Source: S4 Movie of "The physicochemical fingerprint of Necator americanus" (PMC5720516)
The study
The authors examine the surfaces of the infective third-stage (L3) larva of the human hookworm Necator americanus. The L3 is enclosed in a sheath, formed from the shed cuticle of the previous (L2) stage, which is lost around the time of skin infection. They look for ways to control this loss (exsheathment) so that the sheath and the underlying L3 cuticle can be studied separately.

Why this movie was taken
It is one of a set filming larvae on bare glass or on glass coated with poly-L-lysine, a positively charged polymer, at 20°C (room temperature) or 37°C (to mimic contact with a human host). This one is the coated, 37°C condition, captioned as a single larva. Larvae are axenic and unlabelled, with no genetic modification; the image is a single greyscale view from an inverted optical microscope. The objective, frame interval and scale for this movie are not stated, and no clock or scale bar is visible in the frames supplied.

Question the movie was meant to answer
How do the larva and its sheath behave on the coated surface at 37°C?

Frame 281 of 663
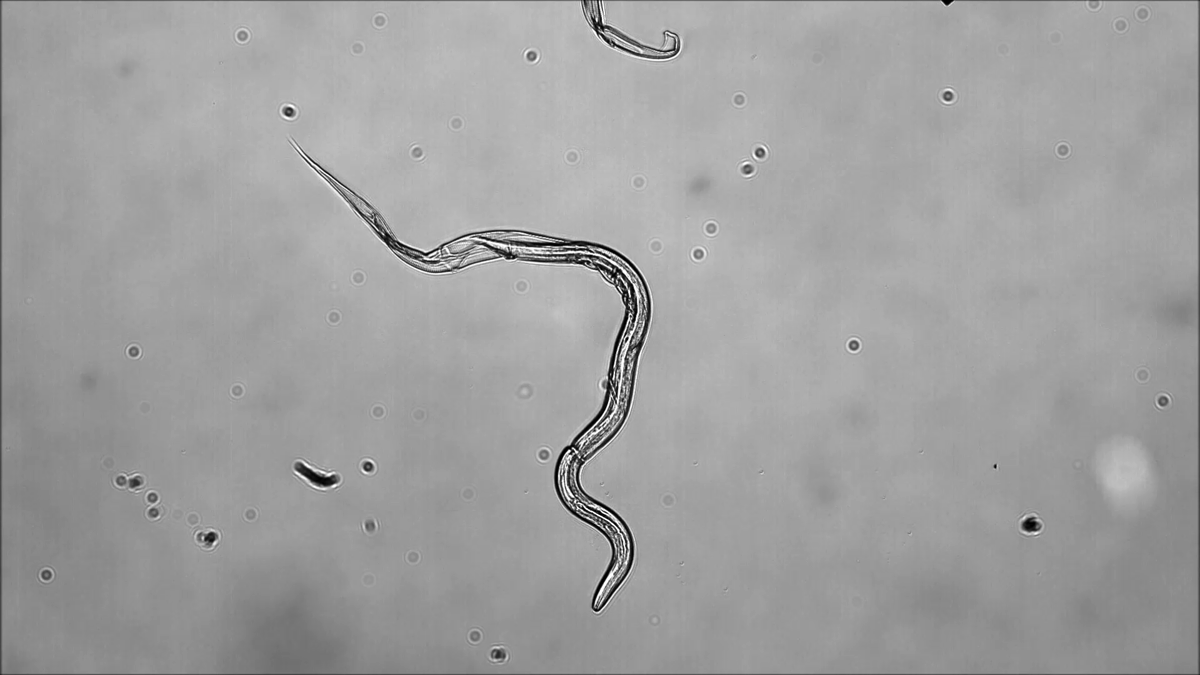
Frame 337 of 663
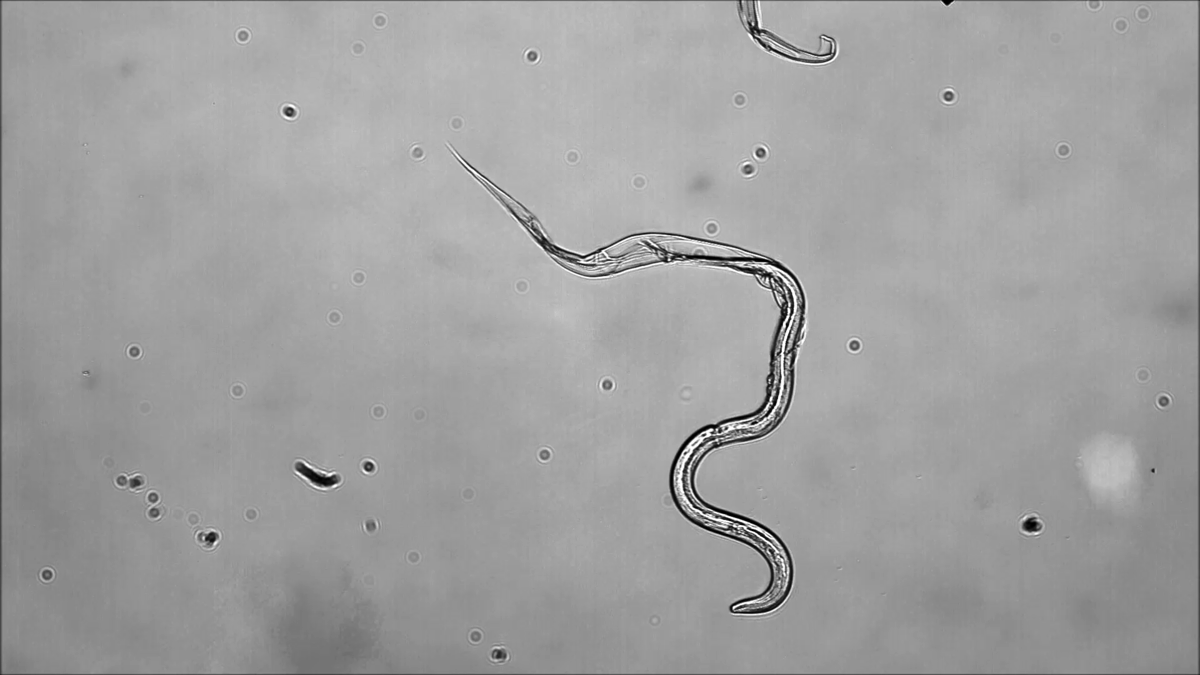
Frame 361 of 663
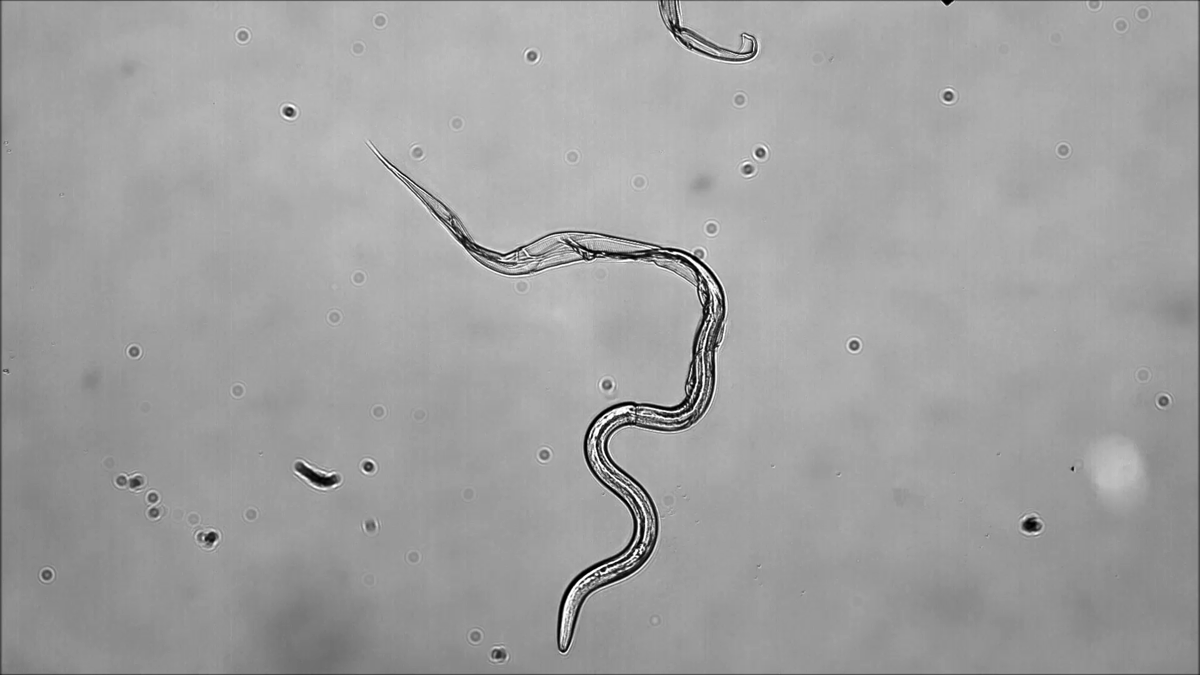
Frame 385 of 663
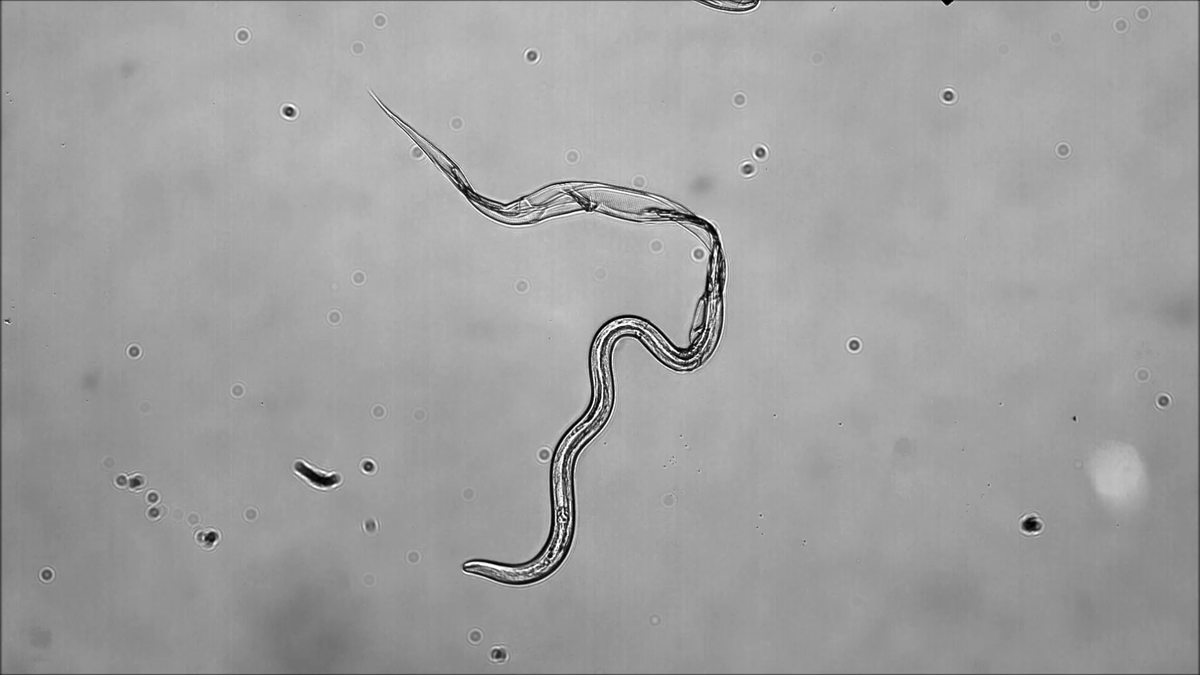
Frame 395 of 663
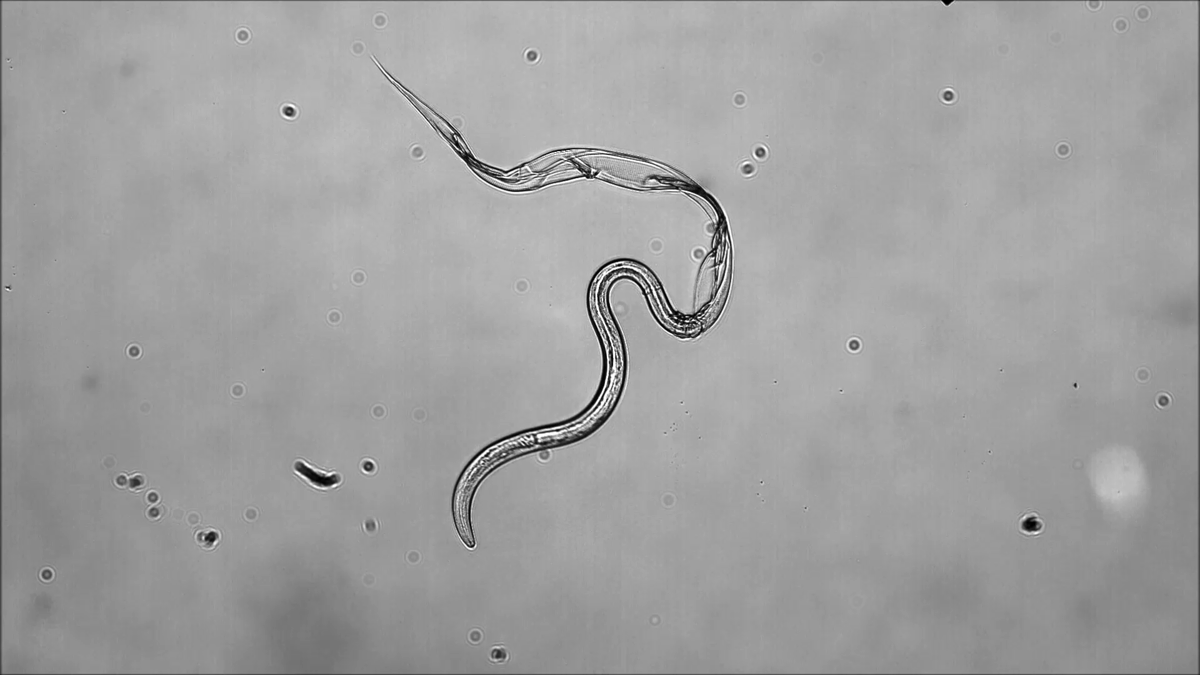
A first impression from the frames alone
The emptied sheath collapses while the larva still plugs it, then refills when the tail leaves: a possible piston and suction effect. The sheath behind the tail collapses and wrinkles as the larva slides forward (frames 227-397). By frame 415, just after the tail has left the rim, the same arch is smoothly filled out. The notes call this springing open once the body is released. A more specific reading is that the larva fits the front of the sheath like a piston. Water would then enter the vacated space too slowly, suction would flatten the thin wall, and opening the mouth of the tube would let water in. If so, sheath permeability and suction would add to the load the larva works against, and the movie holds a rough test of how watertight the sheath is. Release of axial compression or bending could cause the same recovery, so suction is inference.

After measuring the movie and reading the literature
Hookworm's shed skin flattens, then snaps open
In one filmed larva, the empty part of the old skin lay flattened and kinked until the tail came free and then changed, within about 0.2 seconds, towards a narrower and apparently rounder tube; the film cannot tell whether suction, a kink closing the tube, or simple release of pulling and bending is responsible.

What is missing first: no tracer, punctured sheath or fast imaging exists, so suction is untested; and the change was not clearly repeated in three sheaths of the companion movie S5 (one weak, one essentially unchanged, one unreadable). What follows is one larva.

A hookworm larva sheds a sleeve-like sheath by crawling out of its front end. The first reader saw the emptied rear collapse while the larva was still in the mouth and refill when it left, and suggested a piston drawing the wall flat.

The abrupt change is real. The arch of empty sheath is unchanged from 403 to 411 (correlation 0.99), drops to 0.63 at 413, when the tail first lies outside, and has its new outline at 415. From repeated file frames and Fig 1 this is about 0.2 s (inference). Inner lines and folds settle further to about 421 and slowly after that, while the outline persists to 661.

The geometry differs from the description. Part of the arch narrows, from about 40 to 32 px, near the 30.5 px it had with the body inside; the pinched bend ahead widens from about 21 to 26-27 px; the stretch nearer the tail keeps its width. A flattened ribbon becoming rounder is the simplest reading, but cross-section was not seen. Buckles and two elbow kinks remain, so it is not smoothly filled.

For suction: the coincidence with exit, and the paper's report that the rim compresses the body. Against it as sole cause: part of the sleeve opened or turned face-on about a second before exit (24 to 37 px); wrinkles line the bend while the larva still fills it; and a stretch behind the mouth stood open while the arch beyond the twisted bend stayed flat. The mouth sleeve springs straight in the same step, so opening the tube and dropping the load coincide and one movie cannot separate them. I favour release of pull and bending on a thin, kinked tube (about 55%), the kink perhaps acting as the valve; suction as a material contributor is about one in five.

S1-S3 showed no withdrawal in the frames sampled. Fig 1a shows both states without comment, supplementary Fig S3 is too coarse to show the change, and the passages read mention neither collapse nor suction. Searches found nothing on it. Dye inflow, faster imaging, or sheaths punctured near the tail would decide.

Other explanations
(a) Piston and suction, as proposed: about 20% as a material contributor. FOR: the sleeve stays flat while the larva is in the mouth; change starts in the same 0.1 s image as exit; the paper reports the rim compressing the body. AGAINST: partial widening before exit; a stretch just behind the mouth stood open at 395-411 while the arch stayed flat; arch and tail cone both partly changed at 413, no wave from the open end resolved; 0 of 3 S5 sheaths clearly repeat it. (b) Kinked hose: the pinched bend closes the vacated part until the pull ends. FOR: rope-like bend to 411, wider by 415; the S5 sheath that kept its kinks did not refill. AGAINST: no flow marker. Compatible with the main explanation; about 40% as the reason for the delay. (c) A flat ribbon turning from face-on to edge-on with little volume change: explains the pre-release widening and possibly the narrowing; less able to explain simultaneous widening of the pinched part. About 20%. (d) Focus, stage shift or splice: rejected; 403 v 411 correlates 0.99 at zero shift, and the new outline persists to 661. Percentages overlap because causes can act together.

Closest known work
Nearest, opened: PMC5720516 (source). Same movie, anchoring, rim compression, thin wall, wider shed sheath. Left as new: the timed change of the empty sheath at tail exit, in one larva; mechanism untested. PMC10676818 (opened at sheath passages): N. americanus exsheaths at the skin; no sheath mechanics there. PMC10679320 (opened at keyword passages): Haemonchus exsheathment transcriptomics; no mechanics found. PMC2577134 (abstract opening only): chitinase in microfilarial exsheathment. Eight searches found nothing on suction, permeability or recovery of a nematode sheath during escape; older exsheathment literature is largely outside this open library.

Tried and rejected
Tests the suction claim needs and that cannot be run here: tracer or dye inflow; sheaths punctured near the tail; faster imaging of the spread of refilling (only one intermediate image, 413). Repeat in other sheaths was run and was not clearly positive (0 of 3, 1 weak). Refilling as a width increase: rejected, part of the arch narrows. Widths before 337 in a check: rejected, tracking failed at a stage jump; redone in a check (valid from about 205). S5 low correlations as repeats: rejected, larvae cross the boxes. S1-S3 as negative controls: rejected. My earlier explanation of the 0.65 value for 415 v 421: rejected by a check.

